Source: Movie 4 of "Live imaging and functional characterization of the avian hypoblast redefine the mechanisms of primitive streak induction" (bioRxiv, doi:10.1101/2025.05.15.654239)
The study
The authors use live imaging, grafts and microsurgery in early quail embryos to study the hypoblast, the cell layer covering the basal side of the epiblast, and its role around the time the primitive streak forms.

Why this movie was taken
To follow both layers in one embryo. Hypoblast cells expressing tdTomato:Myosin were grafted at 2 h after egg-laying onto the hypoblast of a host expressing memGFP (membrane label), and the chimera was imaged from its epiblast side (confocal, 5x objective, one frame every 6-7 min). Part 1: left, host epiblast (memGFP, shown in grey) with a green grid deformed according to particle image velocimetry (PIV); right, grafted hypoblast cells (tdTomato, shown in grey) with manually tracked positions as magenta dots. Part 2: left, the green epiblast grid and magenta hypoblast positions overlaid; right, movement of the hypoblast relative to the epiblast, as white dots and tracks. The printed clock gives hours post-laying: 2 h in the first frame, 12 h in the last; it probably restarts for part 2 (not certain). Scale bar 1000 µm.

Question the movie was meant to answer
How does each layer move over this period, and how does the hypoblast move relative to the epiblast?

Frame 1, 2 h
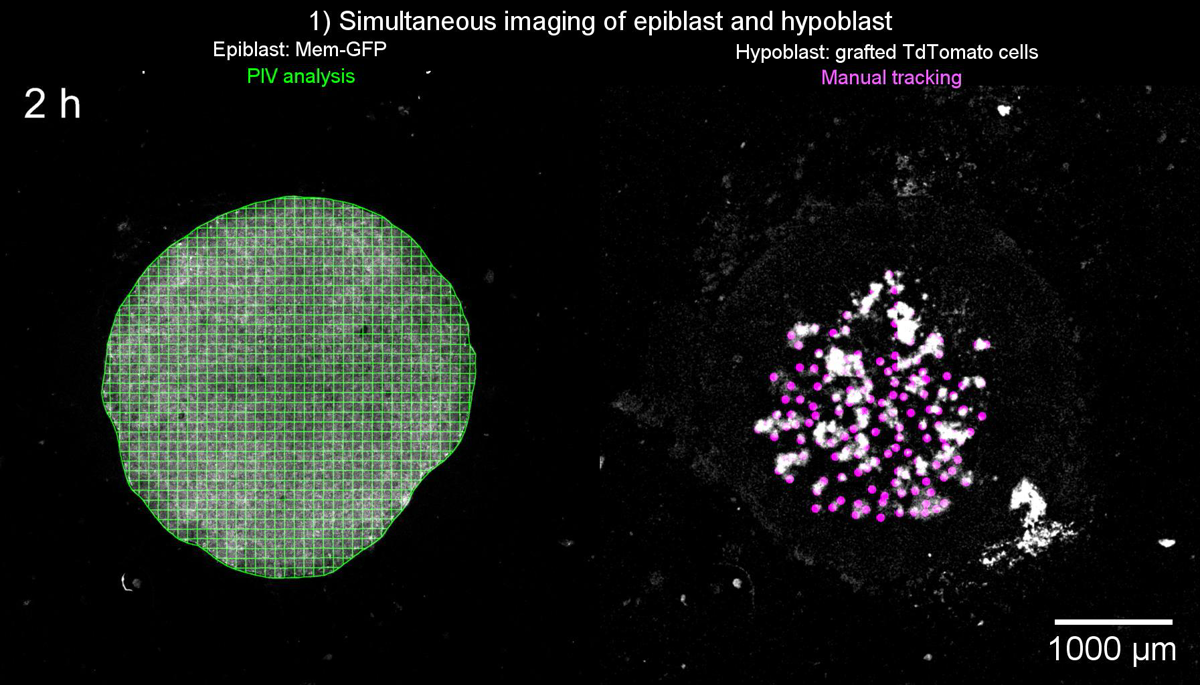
The early quail embryo is a stack of two sheets: the epiblast, an epithelium whose central part will form the whole embryo body, and beneath it the hypoblast, a looser extraembryonic layer. In chick and quail, other work shows that the epiblast streams in two counter-rotating flows, pulled largely by actomyosin contraction along the margin of the embryo proper (PMC11424473), and converges posteriorly to build the primitive streak. The hypoblast is classically described as being displaced from posterior to anterior, and it makes inhibitors of Nodal and Wnt signalling that help restrict where the streak forms (PMC1852305). What is unclear is whether hypoblast cells crawl under their own power or are carried by the epiblast they cover. Tracking both layers in one chimera lets the epiblast's motion be subtracted from the hypoblast's.

At 2 h the memGFP sheet is a nearly round disc about 3.2 mm across, with no streak visible. At this stage it should include not only the embryonic epiblast but also its extraembryonic rim, the area opaca, although no boundary shows here. Its grid is still square because this is the reference state, so any later distortion will report tissue flow and strain. The tdTomato hypoblast cells lie as scattered clumps and small groups across roughly the central 2 mm, which fits a patchy, incompletely joined layer, although grafting itself could also leave gaps. Neither layer's anterior-posterior axis can be read from its shape yet.

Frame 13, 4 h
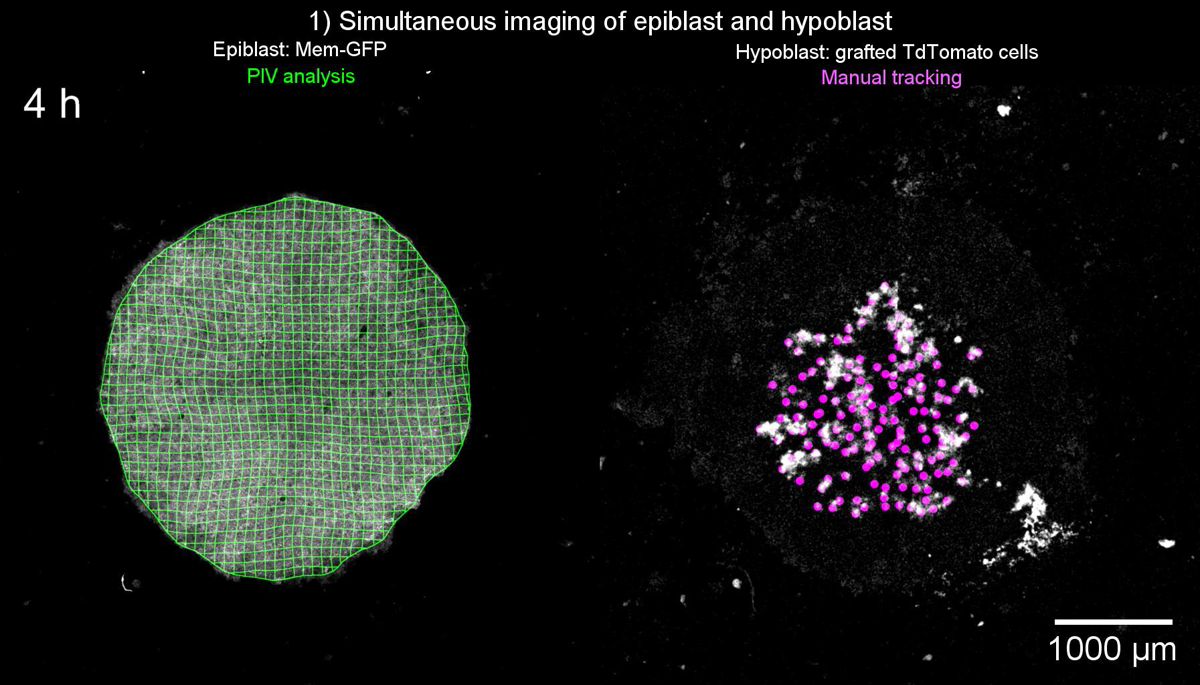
The two layers have begun to move, but slowly, and neither yet shows the large directed flows expected later. In the epiblast, the grid has gone from square to gently wavy, so neighbouring patches are shifting and straining by small amounts, at roughly 15–20 µm per hour beneath the graft. The disc's area is almost unchanged, and no coherent pair of vortices or convergence line stands out. This probably marks a phase before contraction along the margin is organised enough to drive large-scale flow.

The hypoblast changes gradually. Its brightest tdTomato clumps thin and break into smaller groups, probably as grafted cells flatten and spread against the host epiblast, although bleaching or a shift in focus could also dim them. The tracked field draws in slightly from all sides: its tip moves inward by about 100 µm, and its opposite end and both flanks by roughly 25–50 µm on average. The cells largely keep their relative positions, so this looks like small, collective displacement rather than independent wandering. Whether the epiblast carries them cannot yet be judged.

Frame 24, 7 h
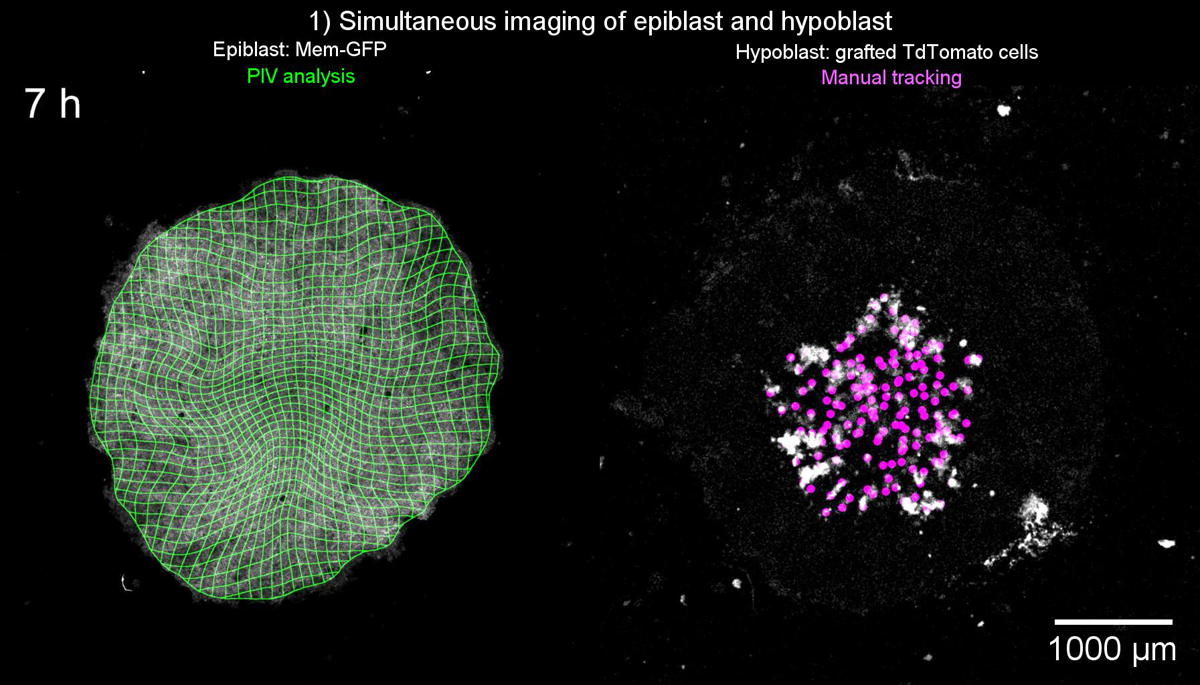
The epiblast has entered its large-scale flow phase: tissue from both flanks is now converging on one sector, which is probably posterior, where the primitive streak will form. Grid columns crowd together in the lower-central disc, rows arch across this zone, and the grid bends sharply on either side, as two mirror-image swirls would produce. The flow beneath the graft is still slow until about 5 h, then speeds up to nearly 80 µm per hour by 7 h, probably as actomyosin contraction along the embryo margin becomes organised. Meanwhile the disc widens from about 3.2 to 3.5 mm and its peripheral grid cells stretch, so outward expansion accompanies local convergence.

The hypoblast cells speed up with the epiblast. They are displaced by roughly 110 µm over this interval, close to the distance covered by the epiblast directly over them; the faster epiblast streams lie partly outside the grafted field. Their anterior tip shifts posteriorly by about 90 µm, and their posterior part narrows by roughly 200 µm while its end barely advances. They largely keep their arrangement as the group becomes more compact. Matching local motion favours passive carriage over independent crawling, although matched motion alone does not say which layer pulls.

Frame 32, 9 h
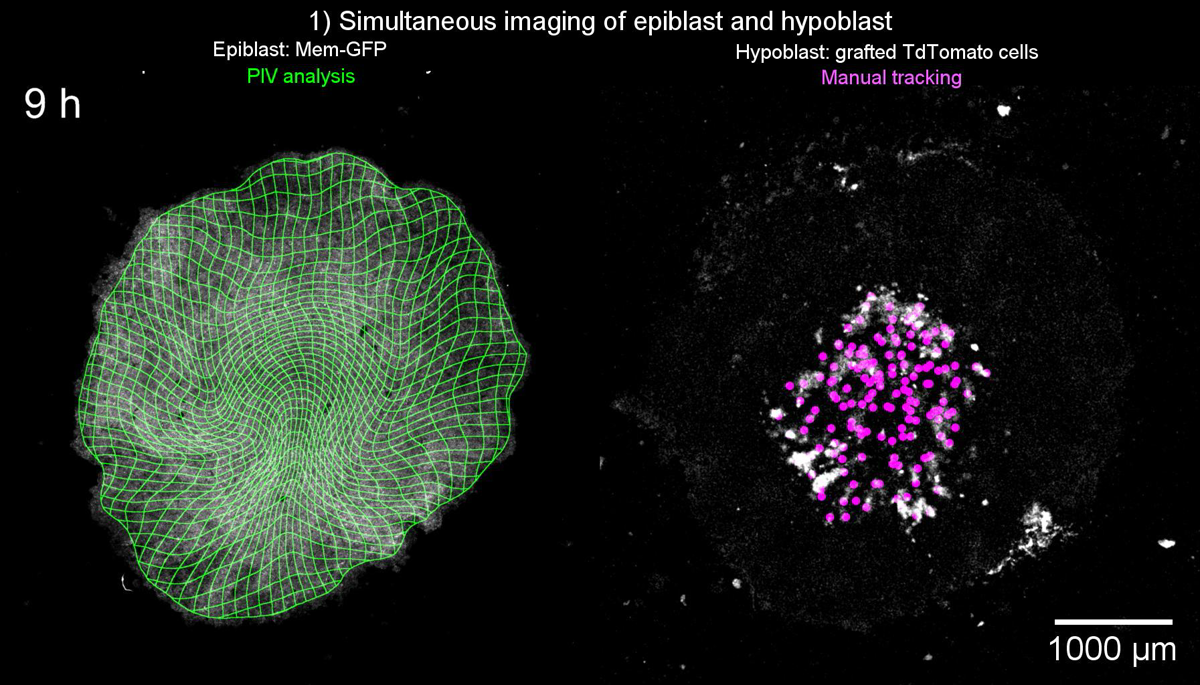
The epiblast keeps flowing without pause, and convergence is turning into elongation along the midline. Tissue from both flanks packs further into the posterior centre, where grid columns become tightly compressed sideways, while the rows arch into a taller dome reaching toward the anterior. The S-shaped bends on either side deepen, strengthening the case for two counter-rotating flows and for the posterior axis inferred earlier. This is the deformation expected as a streak forms, probably from cell intercalation combined with contraction at the margin, although the grid cannot separate these. The disc also widens from about 3.5 to 3.8 mm, continuing peripheral stretch.

The hypoblast flows at the same pace, about 90–100 µm per hour, as the epiblast directly over it. Its tip stops retreating, its anterior shoulder broadens and edges forward by roughly 70–100 µm, and cells on one flank are swept inward and rearward by nearly 200 µm, as part of a swirl. Directions and distances both match the local epiblast, so the hypoblast is joining the counter-rotating flow rather than advancing anteriorly as one sheet. Its outline changes less than the grid does partly because it samples the central disc, away from the most strongly stretched rim.

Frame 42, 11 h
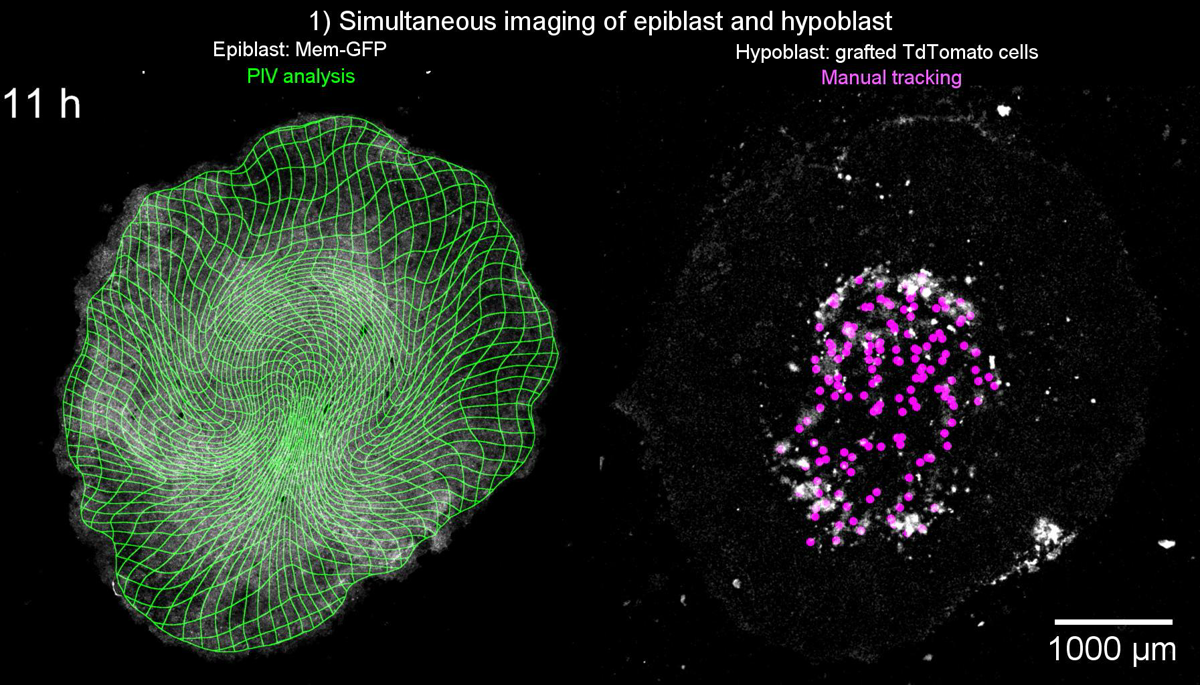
The epiblast is now converging and extending strongly along the probable posterior midline, and the hypoblast beneath it begins to stretch along the same axis. In the epiblast, grid columns pack into a narrow band about 1 mm long, where the streak is expected, while the rows anterior to it arch into a rounded, mushroom-like cap flanked by tighter swirls. The disc keeps expanding, from about 3.8 to 4.2 mm wide and from 4.0 to 4.6 mm long.

The hypoblast field lengthens steadily by about 20%, from roughly 1.9 to 2.3 mm. Its anterior cells advance by about 150 µm and fan into a broad arc, while its rear edge shifts rearward by about 200 µm. Between them, labelled cells thin out beneath the converging epiblast, although unlabelled host hypoblast may fill that gap. Carriage explains much of the forward fanning, since the epiblast there advances about two thirds as far. It does not explain the rear: the epiblast over those cells moves posteriorly by only some 20 µm, so the rear hypoblast is sliding outward across it. Such two-way spreading differs from a uniform anterior crawl and suggests that the hypoblast is beginning to expand while it is carried.

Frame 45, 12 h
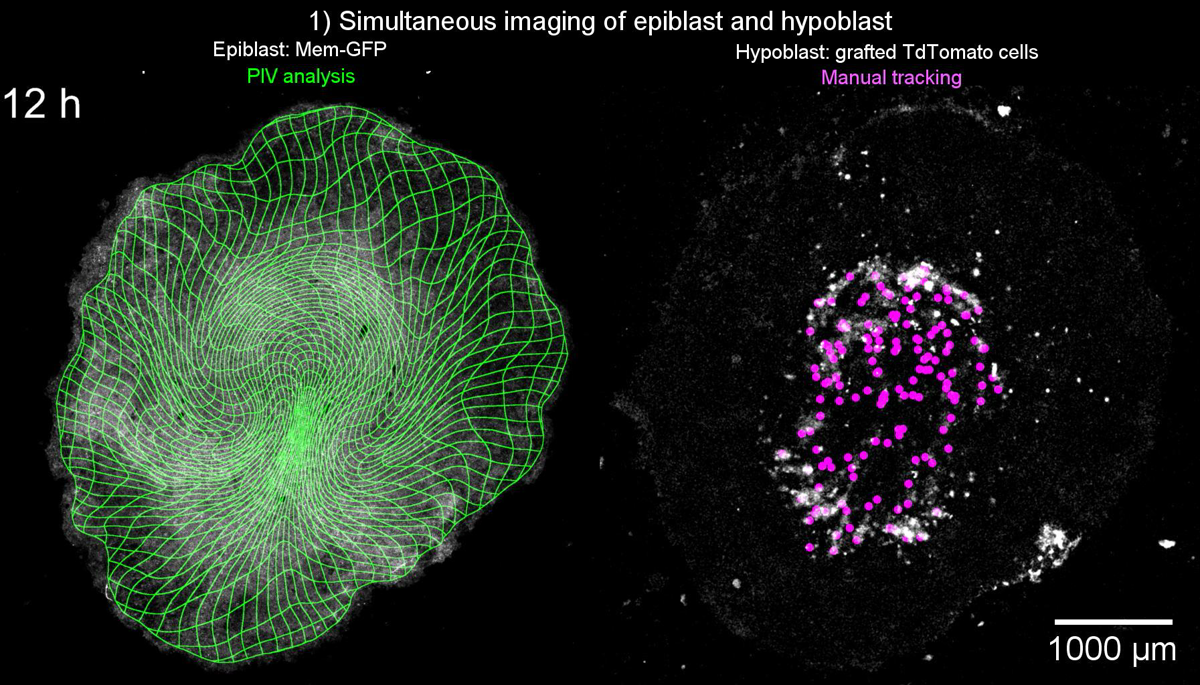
The epiblast is still converging on the posterior midline and extending along it, with no sign of slowing by 12 h. Over this short interval the grid columns there pack more tightly still and the cap anterior to them rounds further, consistent with continued streak formation. The disc gains roughly 150–200 µm in each dimension, so outward expansion of its periphery continues alongside this flow.

The hypoblast continues the divergence seen by 11 h. Its anterior cells advance by about 60 µm and its arc spreads sideways, while its rearmost cells shift 50–90 µm posteriorly. Neighbouring cells largely keep their arrangement, as expected of a deforming sheet rather than of independently migrating cells. The hypoblast still travels as fast as the epiblast over it, and a few tracked cells bunch beneath the compressed midline, so the two layers remain coupled there. The outward spread, however, now exceeds what the epiblast can supply: the rear cells move posteriorly over epiblast that hardly shifts that way, and roughly half of the front's advance is its own. The hypoblast is therefore probably enlarging in area as it is carried, although lag behind midline convergence could add to its sideways spread.

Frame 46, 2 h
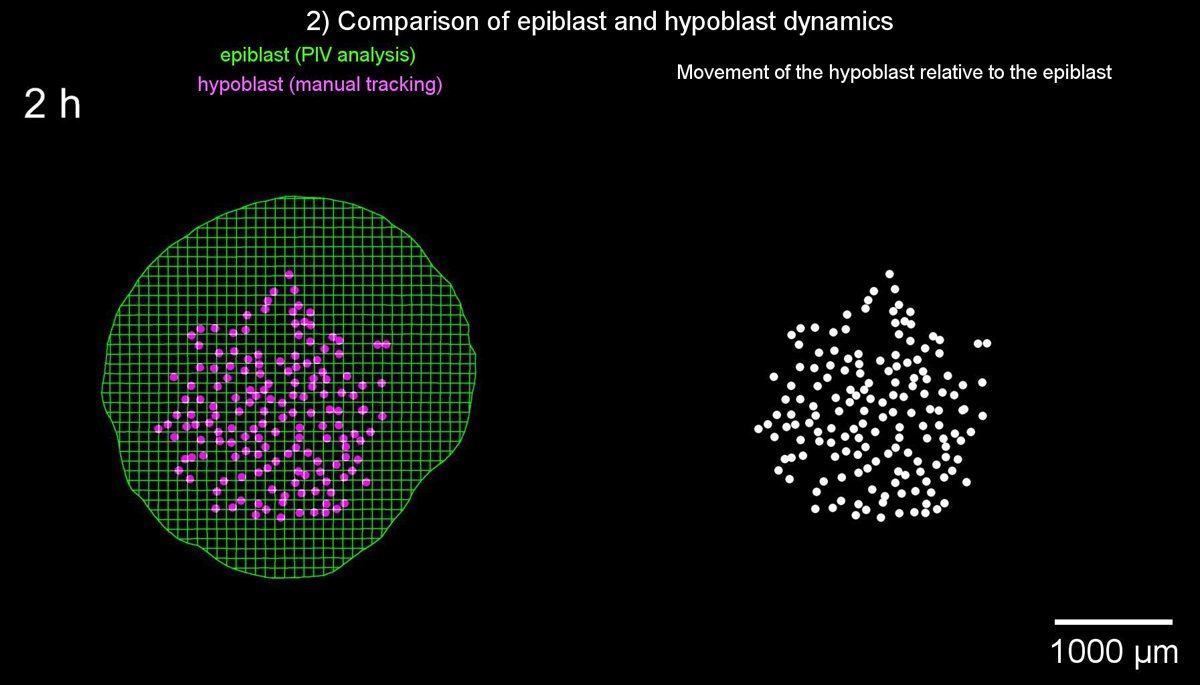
The embryo has not relaxed: the analysis has restarted at 2 h, so the square epiblast grid and compact hypoblast field are again the reference state before the large flows. With both layers registered, the tracked hypoblast cells, about 2 mm across, can be seen to underlie central and posterior epiblast, including the region that later converges toward the probable streak. They therefore sample strongly flowing epiblast, although much of the periphery, including the outer rim that spreads most, goes untested.

The relative map carries no tracks yet, so it says nothing about coupling at this moment. If the epiblast simply carries the hypoblast, subtracting its motion should leave cells nearly stationary. A shared anterior heading would mean active forward crawling; tracks pointing inward or outward on all sides would mean that the hypoblast contracts or expands on its own; and a hypoblast that resists being dragged would leave tracks opposite to the epiblast's flow. About 157 cells are tracked, enough to compare front, flanks and rear.

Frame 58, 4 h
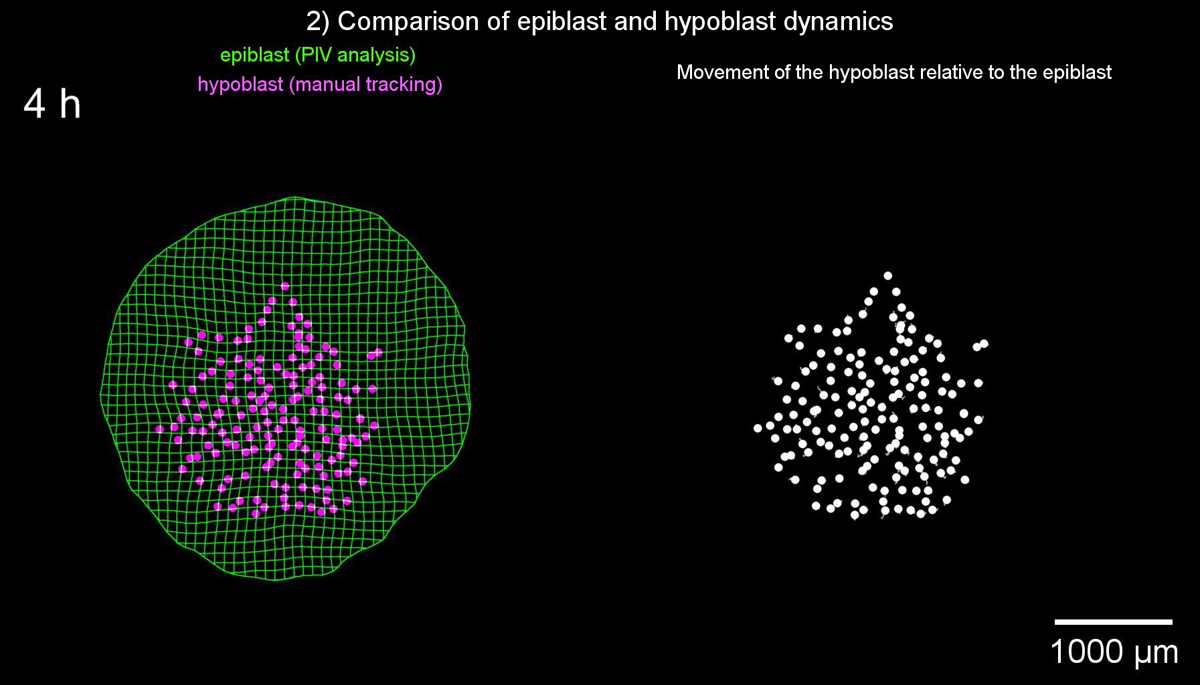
The hypoblast is moving mostly with the epiblast during this slow early phase. The anterior tip of the tracked hypoblast shifts inward by roughly 100 µm and the flanks by about 40–50 µm, yet once epiblast motion is subtracted, the same cells are displaced by only about 20–40 µm. The relative tracks are just short wisps beside a few cells, with no shared forward direction, so coordinated anterior crawling is not evident between 2 and 4 h; if anything, the front lags slightly rearward. What remains points weakly inward on every side, by some 15–25 µm. This could be grafted hypoblast drawing together as it joins into a sheet, but it is close to what tracking can resolve.

Adhesion between the layers, probably through the epiblast's basement membrane, could transmit the shared motion. Co-movement alone does not show which layer drives the other, and slight drift of the whole embryo could contribute. The epiblast grid is only gently wavy, so the stronger test comes when convergence begins.

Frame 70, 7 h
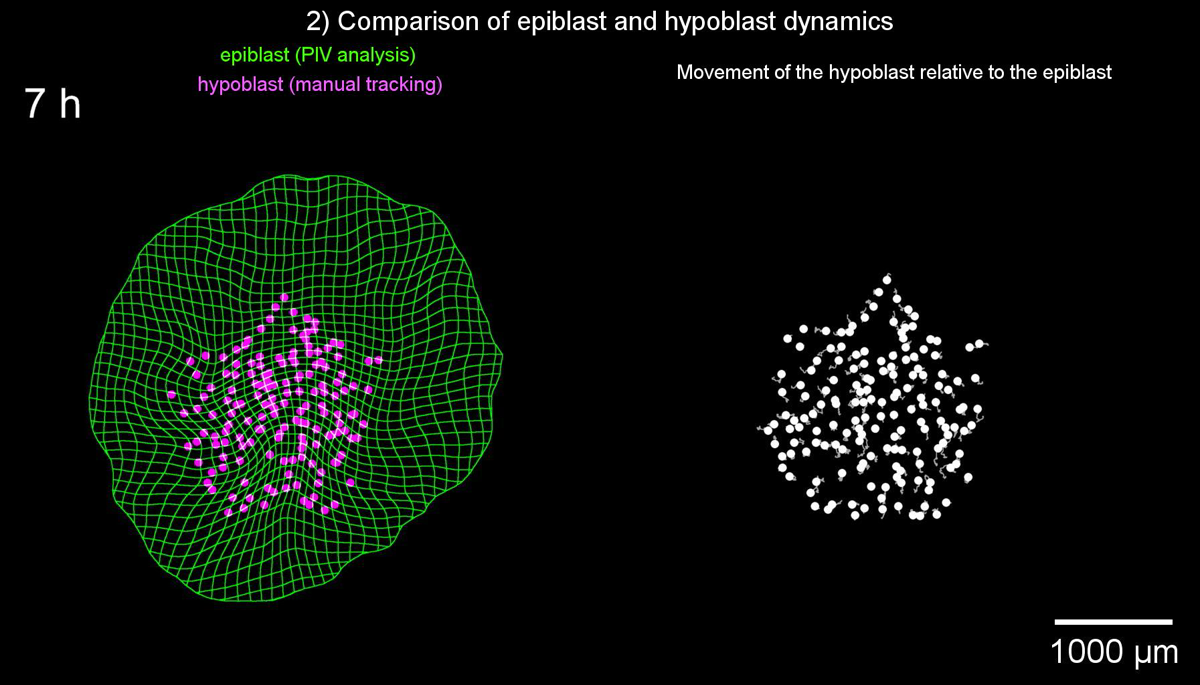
The hypoblast is mostly carried along as the epiblast enters its fast convergent flow, with only modest slippage between the layers. As the epiblast grid bends and compresses toward the probable posterior midline, the cells beneath it move in the same way: the field's anterior tip shifts rearward by about 100 µm, and cells on one flank move inward and rearward, some by roughly 250 µm. After epiblast motion is subtracted, a typical cell moves by only about 40 µm, a third of its total displacement, and the field nearly keeps its earlier outline.

Relative tracks become more visible after about 6 h, as epiblast strain steepens. They remain short, reach about 100–140 µm at most and point in mixed directions, as expected from local slip, small rearrangements or tracking error, but not from a coordinated anterior crawl. The turning of the hypoblast field matches that of the epiblast over it, with almost no rotation left after subtraction. Mechanical coupling therefore probably accounts for most of the narrowing and nearly all of the swirl.

